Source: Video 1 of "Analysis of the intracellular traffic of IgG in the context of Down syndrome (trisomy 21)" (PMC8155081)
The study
The authors use fibroblast lines from donors with and without trisomy 21 to study how cells take up, sort and recycle the antibody IgG, a process involving the receptor FcRn, and what the chromosome 21 gene APP does in it.

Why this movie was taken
It is part of the basic description of IgG uptake and transport in live cells. The cells are AG06922 human fibroblasts, a trisomy 21 line. They were stained with LysoTracker Red for 30 min, then given 0.25 mg/ml Alexa Fluor 633-labelled human IgG1 for 60 min, which was removed before imaging. Green is IgG; red is LysoTracker (lysosomes); yellow is where the two overlap. Single panel, one field with several cells; no untreated or diploid cells for comparison. Live spinning disk confocal imaging at 37 °C, 40× water objective. 80 frames, 7.5 s apart, about 10 min in all. No clock or scale bar is printed in the frames; the methods give 0.096 µm per pixel for the original images.

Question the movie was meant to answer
Where is the IgG inside the cells after uptake, does it move, and how does its position relate to that of lysosomes over time?

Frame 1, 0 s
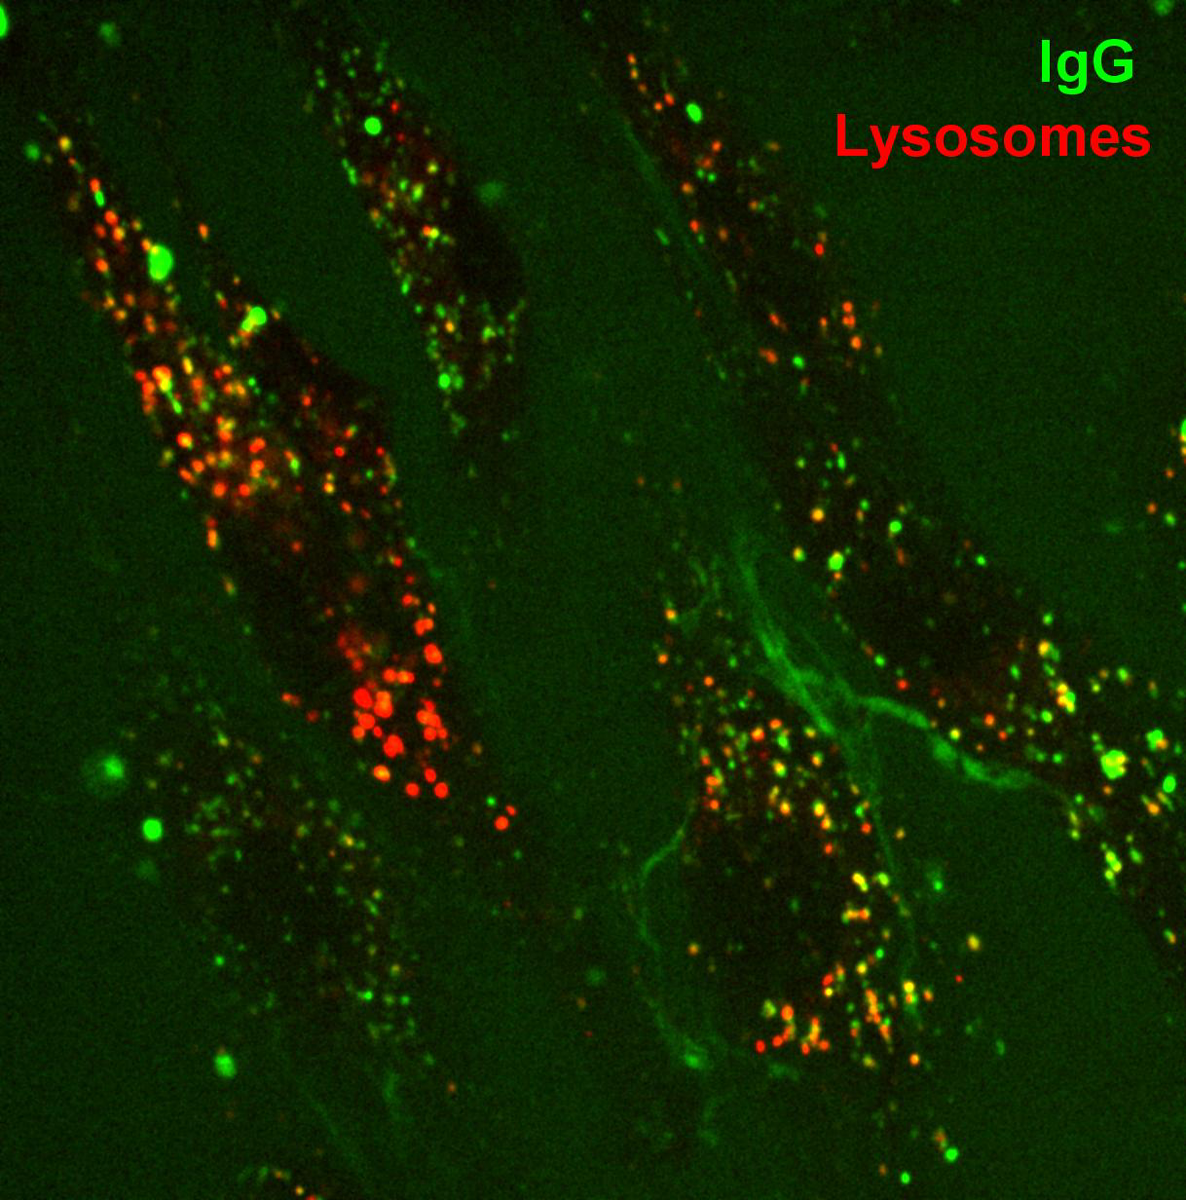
These human trisomy 21 fibroblasts have internalised IgG and are sorting it among endosomes and lysosomes. Fibroblasts are thought to take up IgG mainly in bulk fluid, because FcRn binds it poorly at neutral pH. In acidifying endosomes FcRn can capture IgG and return it to the surface, while unbound IgG goes on to lysosomes for degradation. In other work, extra APP enlarges early endosomes and disturbs this traffic; with no diploid cells here, the movie cannot test that. It asks where the IgG sits, whether its carriers move, and how they relate to acidic compartments.

After an hour of loading, IgG is already spread along the pathway. Discrete puncta surround dark, probably nuclear, areas, so the IgG is held in vesicles rather than free in the cytosol. Some contain IgG alone, probably early or recycling endosomes; others combine IgG with LysoTracker, suggesting delivery to late endosomes or lysosomes, though LysoTracker marks acidity rather than lysosomal identity. Cells differ: one carries mostly small, IgG-dominated puncta, while its neighbour packs large LysoTracker-rich organelles with little IgG at one end of its nucleus and mixed ones at the other. The IgG-positive strands between cells are probably antibody stuck to matrix or cell remnants. One frame cannot show movement or fusion.

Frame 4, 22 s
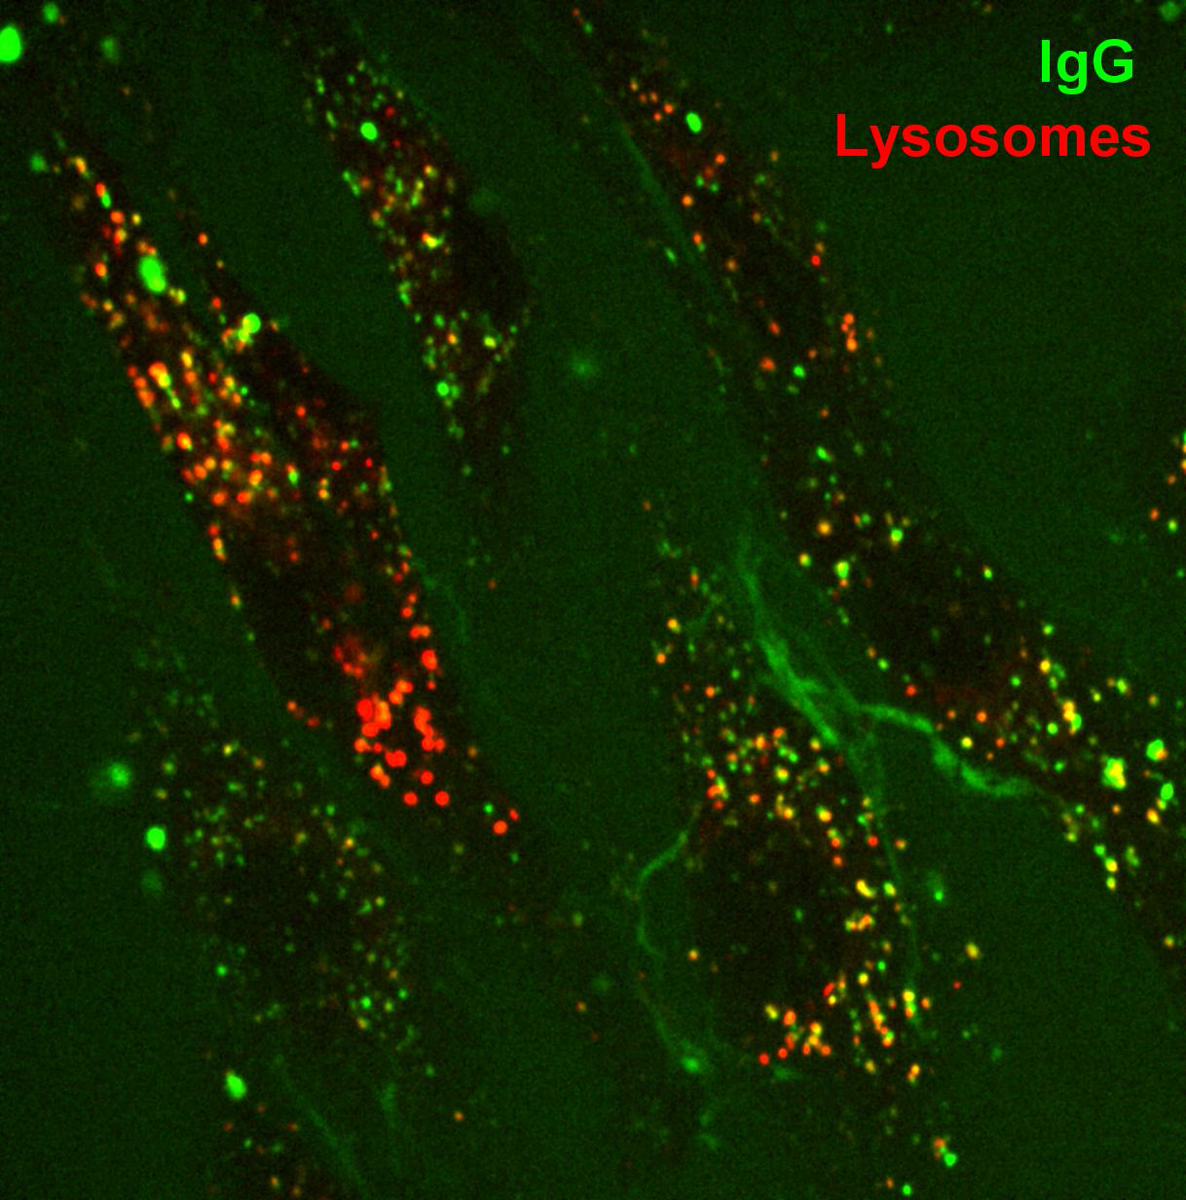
The IgG carriers and acidic organelles jostle locally over these 22 s while keeping the same overall sorting pattern. Much of the displacement is shared by cells and extracellular strands, so it is field drift rather than transport. Beyond that drift, neighbouring puncta in the LysoTracker-rich cell shift slightly against one another, and a small IgG punctum comes into view at its margin by 15 s. It may have moved along the cell or entered the focal plane from above or below.

The large acidic organelles at one end of this cell's nucleus stay clustered and IgG-poor, while those at the other end keep their mixed signal. Lysosomes are often tethered or pause between motor-driven runs along microtubules, which probably explains this stability. No fusion or transfer of IgG into an acidic organelle can be followed here, so these compartments are apparently at a slowly changing stage of sorting.

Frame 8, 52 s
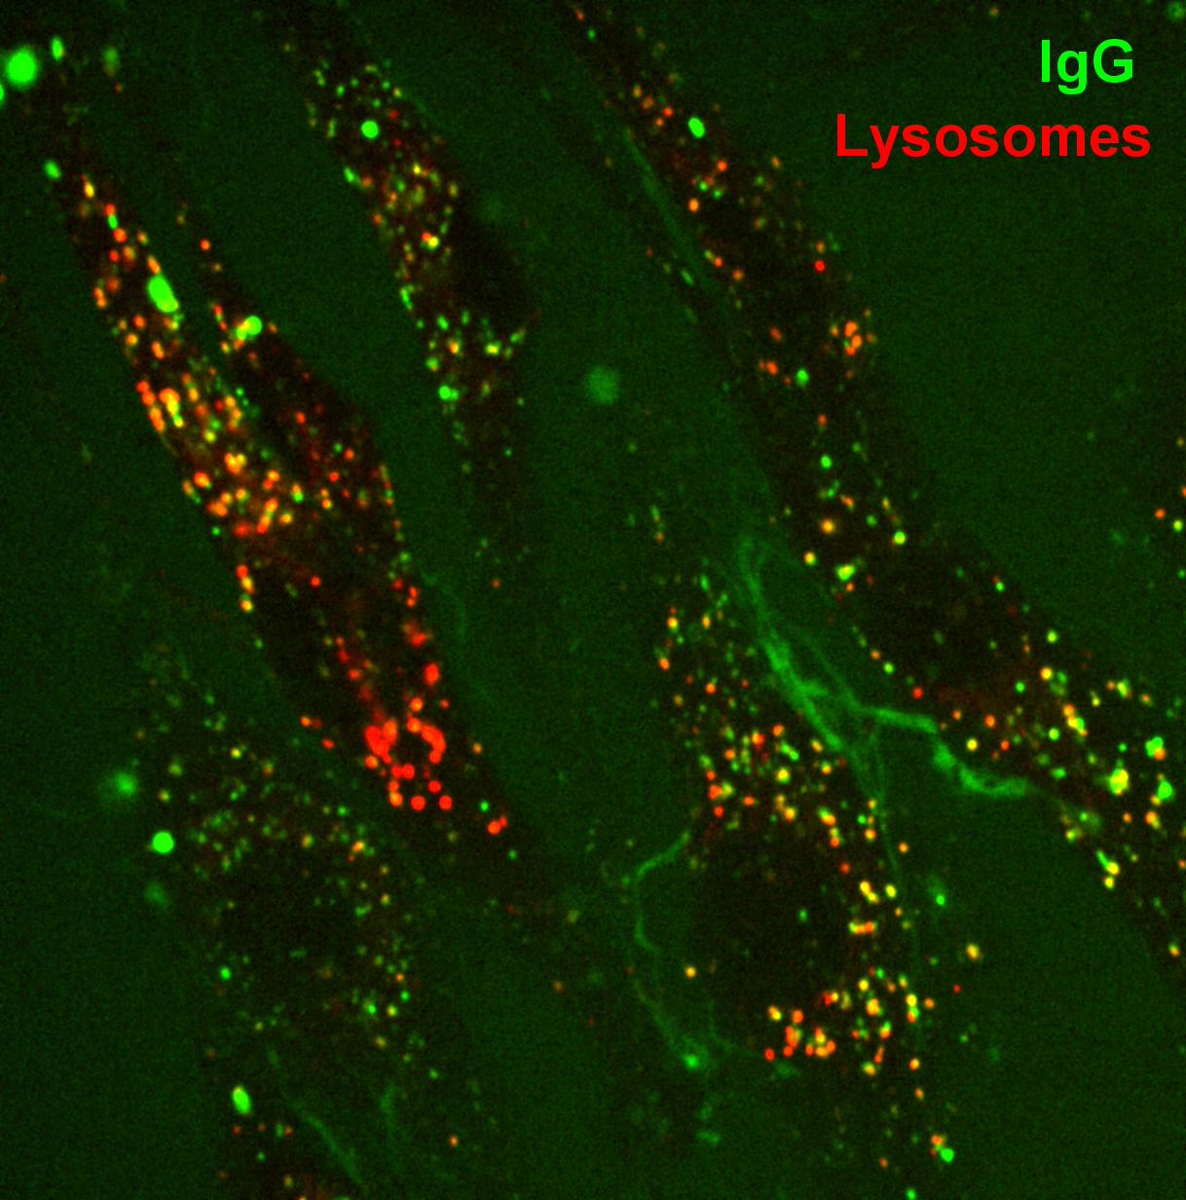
One arm of the LysoTracker-rich fibroblast is sliding toward its nuclear region, carrying its IgG compartments with it. From 22 to 52 s its tip, a large IgG-bright body and the mixed organelles move steadily in the same direction, while the extracellular strands, the adjoining arm and the far perinuclear cluster shift much less, so this exceeds field drift. The shared direction suggests the cytoplasm is being pulled as a unit, probably by actomyosin retraction of the process, rather than each vesicle being driven by its own motor. The arm could instead belong to an overlapping cell.

Individual organelles also rearrange. At the nucleus's other end, the large IgG-poor acidic compartments draw into a tighter arc, with smaller ones lined up toward it; they may be touching, but fusion cannot be resolved. They gain no clear IgG, and the mixed organelles keep both labels, so position changes faster than cargo content. In the other cells the IgG puncta mostly jostle locally.

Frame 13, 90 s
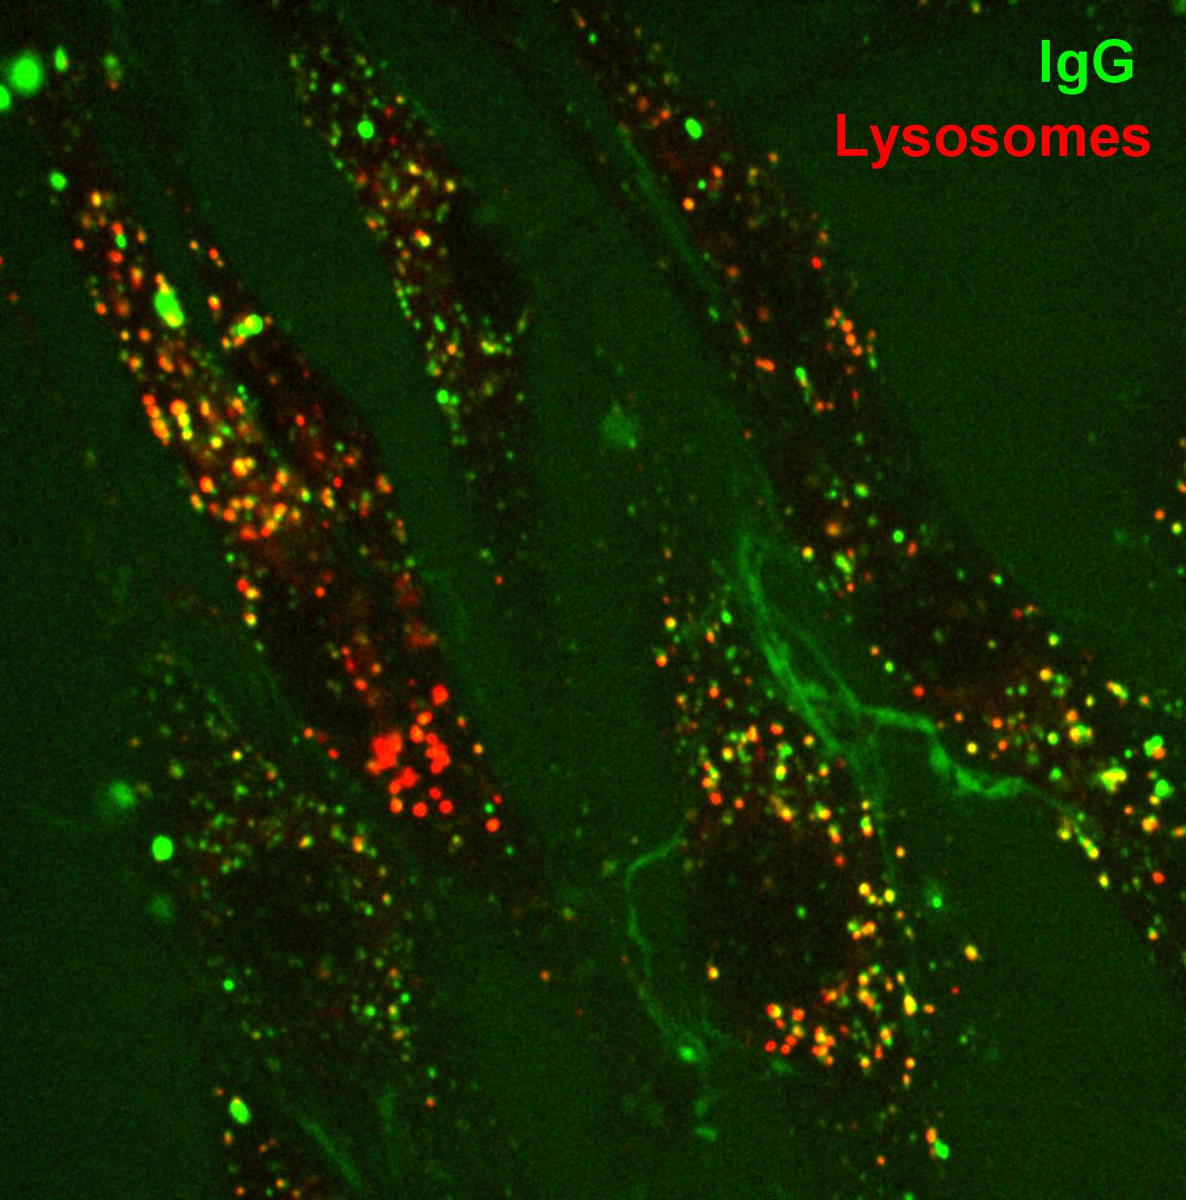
The LysoTracker-rich fibroblast is still pulling in its arm, and the movement now reaches its cell body. The arm's tip and large IgG body advance furthest, puncta beside the nucleus follow, and the far edge of the acidic cluster moves least. This gradient fits the retracting process pushing or compressing the cytoplasm ahead of it. The adjoining arm barely moves, so it is either firmly anchored or part of an overlapping cell.

In the acidic cluster, a large organelle approaches from nearer the nucleus and the central gap fills, while neighbours blur out of focus. The cluster stays IgG-poor, so crowding has not brought visible antibody delivery. Acidic organelles now lie against the large IgG body, but contact or transfer cannot be told from overlap.

In the long neighbouring fibroblast, a compact group of acidic organelles spreads into a chain along the cell, probably on microtubules. Here carriers move individually, without obvious movement of the whole cell.

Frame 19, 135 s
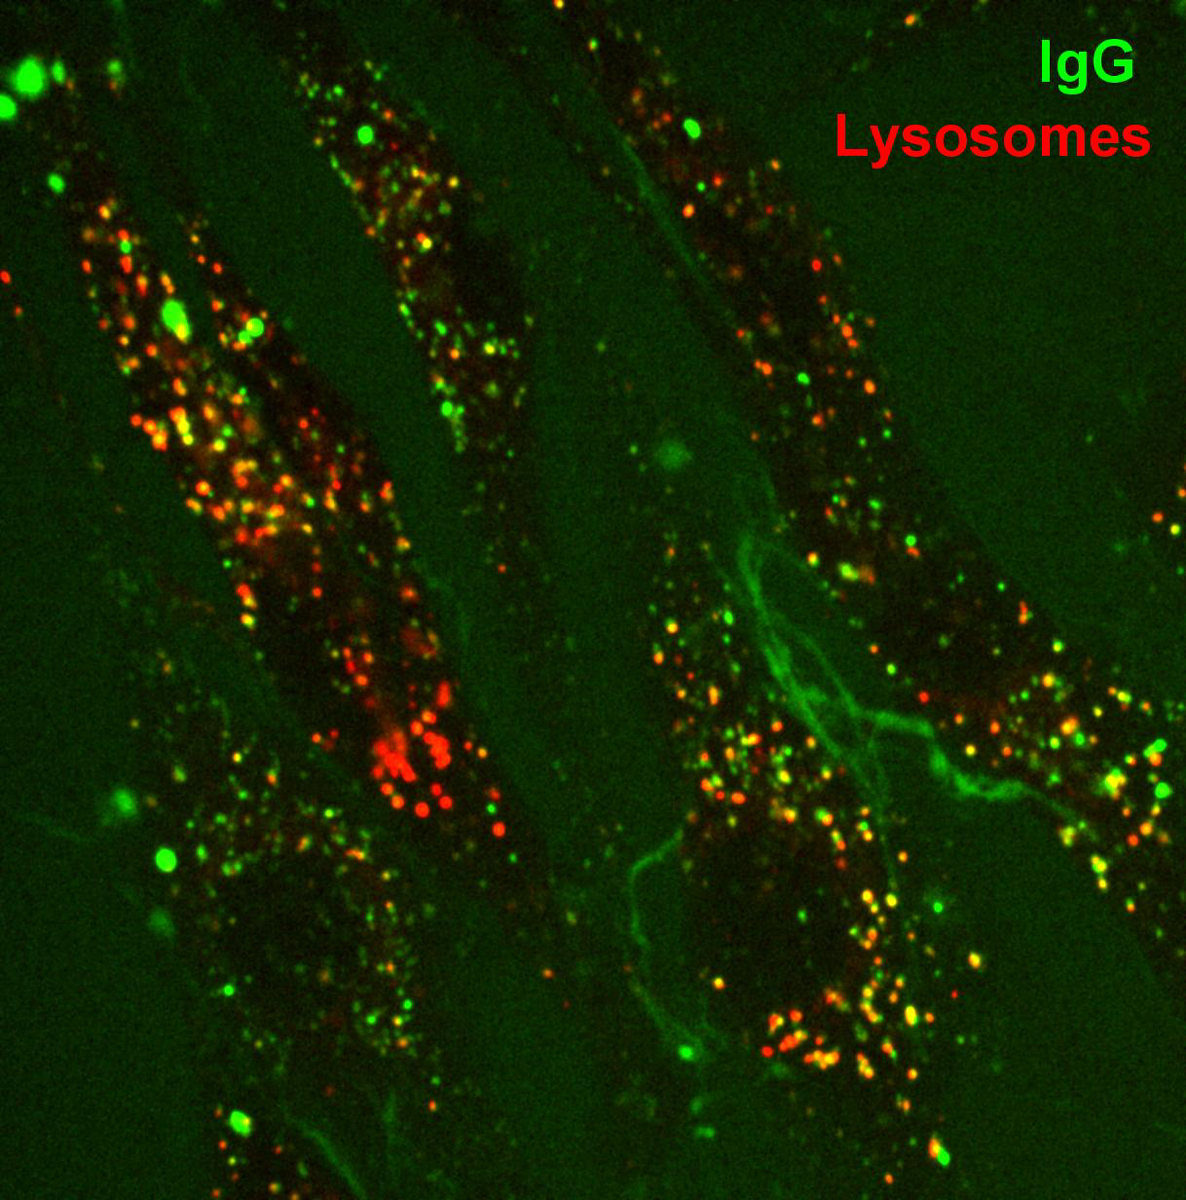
The LysoTracker-rich fibroblast is finishing its pull: the arm's tip has stopped, while the middle of the arm is still drawn inward. From 90 to 135 s the large IgG body creeps on toward the nucleus, but the organelles at the tip and the mixed ones by the nucleus stay almost in place. The cytoplasm between the IgG body and the nucleus is therefore probably being compressed, with the nucleus and its surrounding cytoskeleton resisting.

Within that cytoplasm, a few acidic organelles move sideways to the cell margin and form a short row, across the arm's direction of pull. This suggests independent, probably motor-driven movement. The large acidic organelles beyond the nucleus rearrange but stay IgG-poor; the small IgG puncta at their outer margin remain separate, without visible delivery.

In the long neighbouring fibroblast, acidic organelles now extend farther along the cell edge, supporting transport along its length. A blurred IgG-positive body glides steadily between cells; it is probably an extracellular aggregate or material on a cell surface, so its movement should not be counted as endosomal traffic.

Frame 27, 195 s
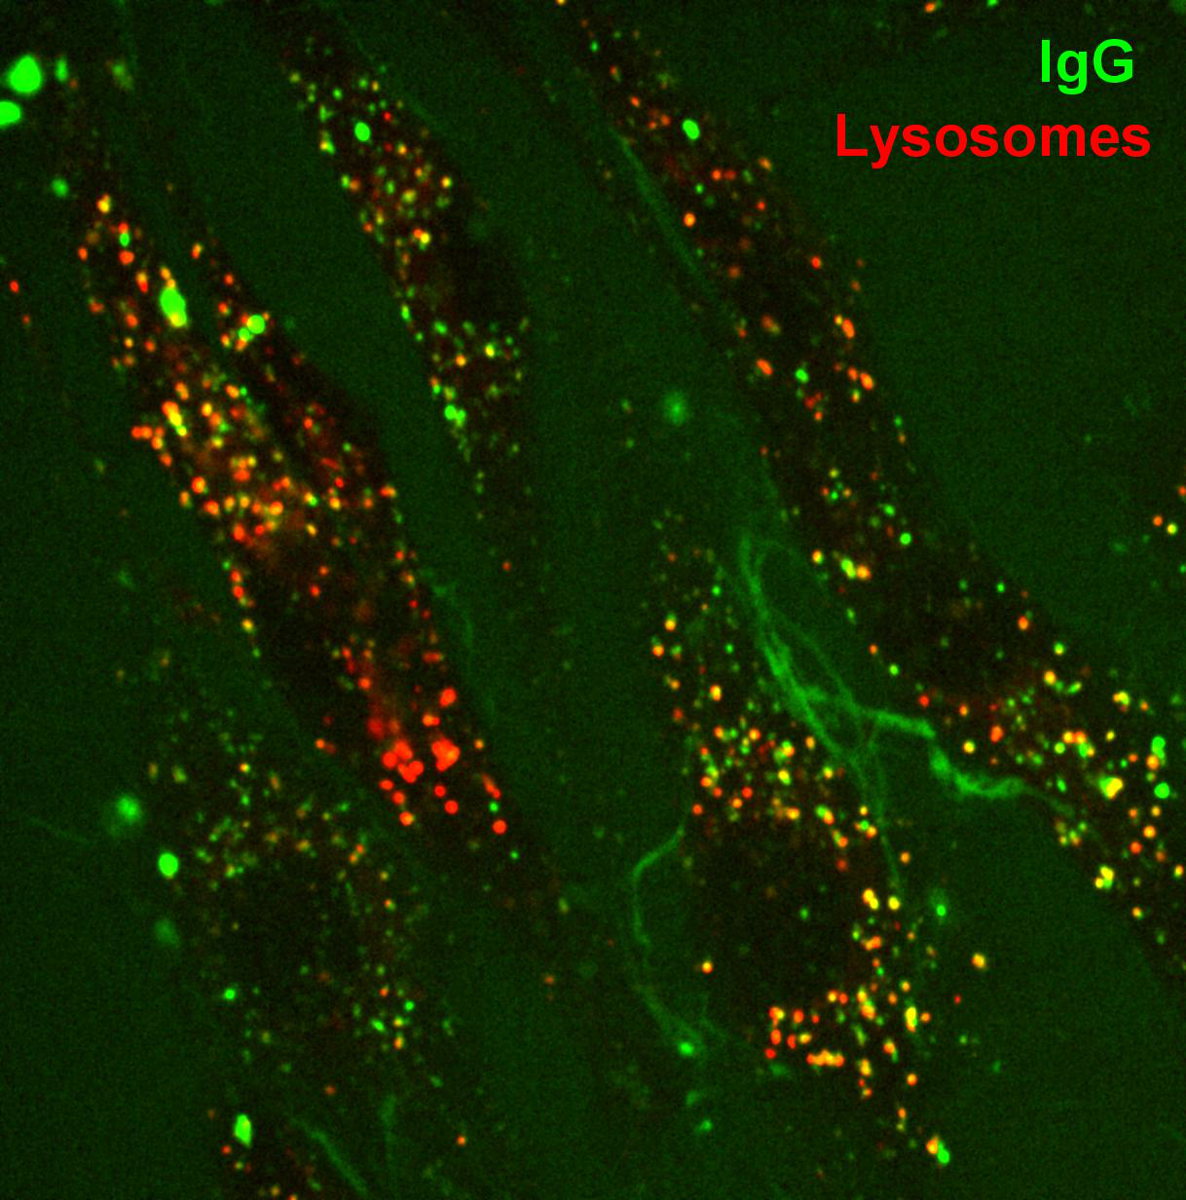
The LysoTracker-rich fibroblast has stopped drawing in its arm, and the arm's contents creep back outward. The large IgG body edges away from the nucleus, mainly after about 165 s, mixed organelles near it shift slightly the same way, and the adjoining arm barely moves. Contractile tension has probably eased, letting compressed cytoplasm relax. The short acidic row holds its place at the margin.

Beyond the nucleus, the arc of large acidic organelles loosens into tight clumps, and a blurred one becomes clearer on the nuclear side, probably entering focus. Some look merged, but touching cannot be told from fusion. They stay IgG-poor, while mixed compartments in the other cells keep both labels, so no delivery is evident.

In the long neighbour, part of the acidic chain bunches up, consistent with carriers stopping or reversing.

The blurred IgG body between cells turns back at about 142 s, retreats until about 157 s and then, after a small shift, stays put. Turning and stopping argue against free drift and favour a loose attachment to a cell surface, though a carrier in a thin process remains possible.

